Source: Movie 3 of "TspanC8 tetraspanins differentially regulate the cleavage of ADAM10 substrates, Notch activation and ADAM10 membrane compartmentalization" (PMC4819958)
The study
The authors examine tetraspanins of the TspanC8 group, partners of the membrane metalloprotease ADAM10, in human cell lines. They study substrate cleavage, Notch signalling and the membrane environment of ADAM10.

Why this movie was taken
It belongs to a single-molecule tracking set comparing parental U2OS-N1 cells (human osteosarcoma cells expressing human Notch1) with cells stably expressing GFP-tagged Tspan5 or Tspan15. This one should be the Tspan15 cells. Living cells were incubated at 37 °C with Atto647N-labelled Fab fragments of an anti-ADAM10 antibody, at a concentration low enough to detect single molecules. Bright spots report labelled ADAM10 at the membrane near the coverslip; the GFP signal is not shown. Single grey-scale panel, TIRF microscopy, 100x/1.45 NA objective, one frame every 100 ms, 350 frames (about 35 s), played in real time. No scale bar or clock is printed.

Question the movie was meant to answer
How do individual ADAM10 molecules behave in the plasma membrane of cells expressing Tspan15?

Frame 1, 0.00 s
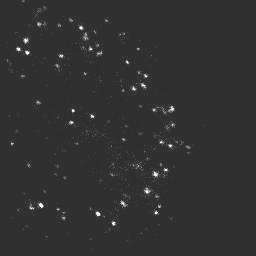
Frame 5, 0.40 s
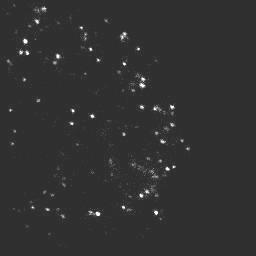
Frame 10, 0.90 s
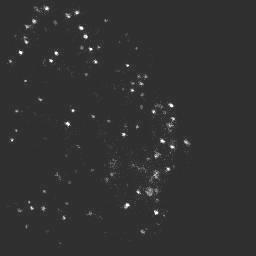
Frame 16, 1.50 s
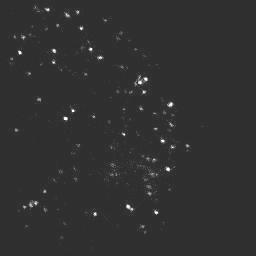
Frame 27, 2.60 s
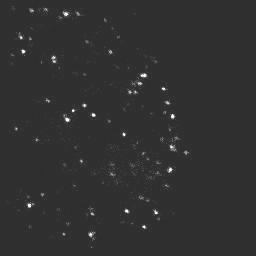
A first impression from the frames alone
The lower-right-margin site seems to have two adjacent docking positions and is occupied from the first frame. The notes name this site from 22.1 s, but the close-ups show a spot here from 0.0 s in nearly all sampled frames. Up to about 5.9 s it is a round spot. From 7.3 s to about 14 s it is often an elongated doublet with a constant upper-left to lower-right axis. After 21.9 s it is mainly a round spot about one spot width up and left of the early one, but at 18.9 to 19.9 s it is near the early position. The left-of-centre site does not shift, so stage drift is unlikely. Inference: two neighbouring retention points within one structure exchange labels, which argues against a single anchored molecule and is harder to explain by one dye on glass.

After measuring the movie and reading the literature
Two fixed bright points sit side by side
At one place in one cell, near its edge, the ADAM10 label lights up at two fixed points about 0.4 micrometres apart that switch on and off separately, but the movie cannot tell whether new molecules arrive or the same ones blink.

What cannot be decided comes first. This movie cannot show whether the two points are refilled by new ADAM10 molecules or whether the same labels blink, nor whether they sit in the membrane or are stuck beneath the cell. It has no GFP over time and no non-binding Fab control.

The doublet itself is real: 1 site in 1 cell. Points A and B lie 2.84 px apart, about 0.42 um by the Fig. 6a bar. One fixed spot leaves 40% of the variance unexplained, two leave 7%. Free fits fall into two clusters and a reference spot excludes drift.

B is lit from the first frame. A brightens in a single frame at 71 while B stays on, and both shine for about 8 s with almost uncorrelated brightness. B drops out at 151, A by 159, B comes back dimly, A returns at 207, B is lost by 216 and A goes on alone. Both were lit in 102 frames, which excludes one hopping molecule. None of the five main events is a hand-over, so the first reader's "exchange labels" is not supported. In 0 of 3 onsets checked did a visible spot move in.

I added a test of where each point relights. Relative to the reference, each returns to within about 0.4 px. This suits a tight dock, but suits a blinking fixed label just as well, so I lowered the refilling account. A weak signal at A before frame 71 also means that A may not have been empty.

The paper describes a confined ADAM10 class and related work describes stable tetraspanin-enriched areas that hold several molecules. Reuse of small neighbourhoods exceeds control in 3 of 3 movies at 8 and 15 px, but at 5 px it does not when all dwells are counted. I therefore claim no general rule. A clear long-lived pair appears in 0 of 2 other movies; 0.08 were expected here by chance, and this one was chosen after looking.

Atto647N probes bind glass. The lack of bright spots off the cell speaks against that, unless illumination is weaker there. "One dye on glass" is excluded; two stuck dyes are not.

Fig. 6 and Supplementary Table 2 do not show the pair. Nearest is PMC8395132. What is left as new is one resolved ADAM10 pair with its on/off record.

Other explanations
1. One molecule hopping between two points: about 0.02. Both are lit together for 102 frames, and 0 of the main on/off events (A on 71, B off 151, B on 167, A on 207, B off 216) shows one point gaining as the other loses.
2. Drift or moving edge: about 0.01. Stable reference, two clusters, B relights after A-only frames.
3. Two labels fixed to glass or debris under the cell: about 0.35. For: Atto647N probes bind glass and give immobile spots in cell tracking (PMC3458086); precise relighting at each point. Against: none off the cell, though that area may be less illuminated.
4. Chance neighbours, two unrelated retained molecules: about 0.3, overlapping with 3. Expected long-lived pairs 0.084, observed 1, about 8% before post-hoc choice.
5. Two docks of one structure refilled by new molecules: about 0.12. For: several lit periods at each point; B starts brighter (about 250-300) and falls to about 150 by frames 36-60, suggesting more than one dye. Against: in 0 of 3 onsets checked (71, 167, 207) is a mobile spot seen entering; nearest in the preceding frame 10.4, 13.1 and 10.4 px away.
6. Compression artefact: about 0.01.

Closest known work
Nearest: PMC8395132 (opened), same labelling and software; says tetraspanin-enriched areas correspond to several molecules confined at the same place and time. Same: multiple molecules at one stable place. Differs: tetraspanins, not ADAM10; no resolved pair of positions in the passages read.
PMC4036545 (opened): CD9 trapped transiently or for the whole observation in stable areas; no paired points in the passages read.
PMC7340497 (opened): ADAM10-SNAP hotspots in living fibroblasts, visited by PSEN1; no sub-positions in the passages read.
PMC3458086 (opened): immobile Atto647N probes stuck to glass; the artefact rival.
PMC6892437 (opened): ADAM10 endocytosis; no single-molecule passage returned.
Searches: checks. Left as new: only this one resolved ADAM10 pair with its on/off record.

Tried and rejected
Drift: rejected. Single moving spot: rejected. Hand-over between points: none found. Visible lateral arrival: 0 of 3 onsets. Different landing points on relighting, which would have favoured new molecules: not seen; positions repeat within about 0.4 px. Simultaneous neighbouring dwells: not above control in any movie (1 vs 1.9, 4 vs 9.9, 1 vs 4.3), but the detector merges close pairs and has little power. Reuse more than 2 s apart: this movie 60 vs 21.8 with 15-px jitter (P about 0.002), 36.6 with 8 px (P about 0.002), 53.4 with 5 px (P = 0.20); one entry per site 20 vs 14.8 with 5 px (P = 0.11). Others with 5 px, all dwells: P = 0.16 and 0.53; one per site: P = 0.002 and 0.01. A 5-px jitter keeps many true neighbours, so it is strict but weak. Same-track pairs 1.8-4 px apart also exceed control (17 vs 2.2, 31 vs 4.2, 20 vs 2.8), so some neighbouring dwells are one molecule relocating. Link to GFP puncta: no clear match, still panel only.

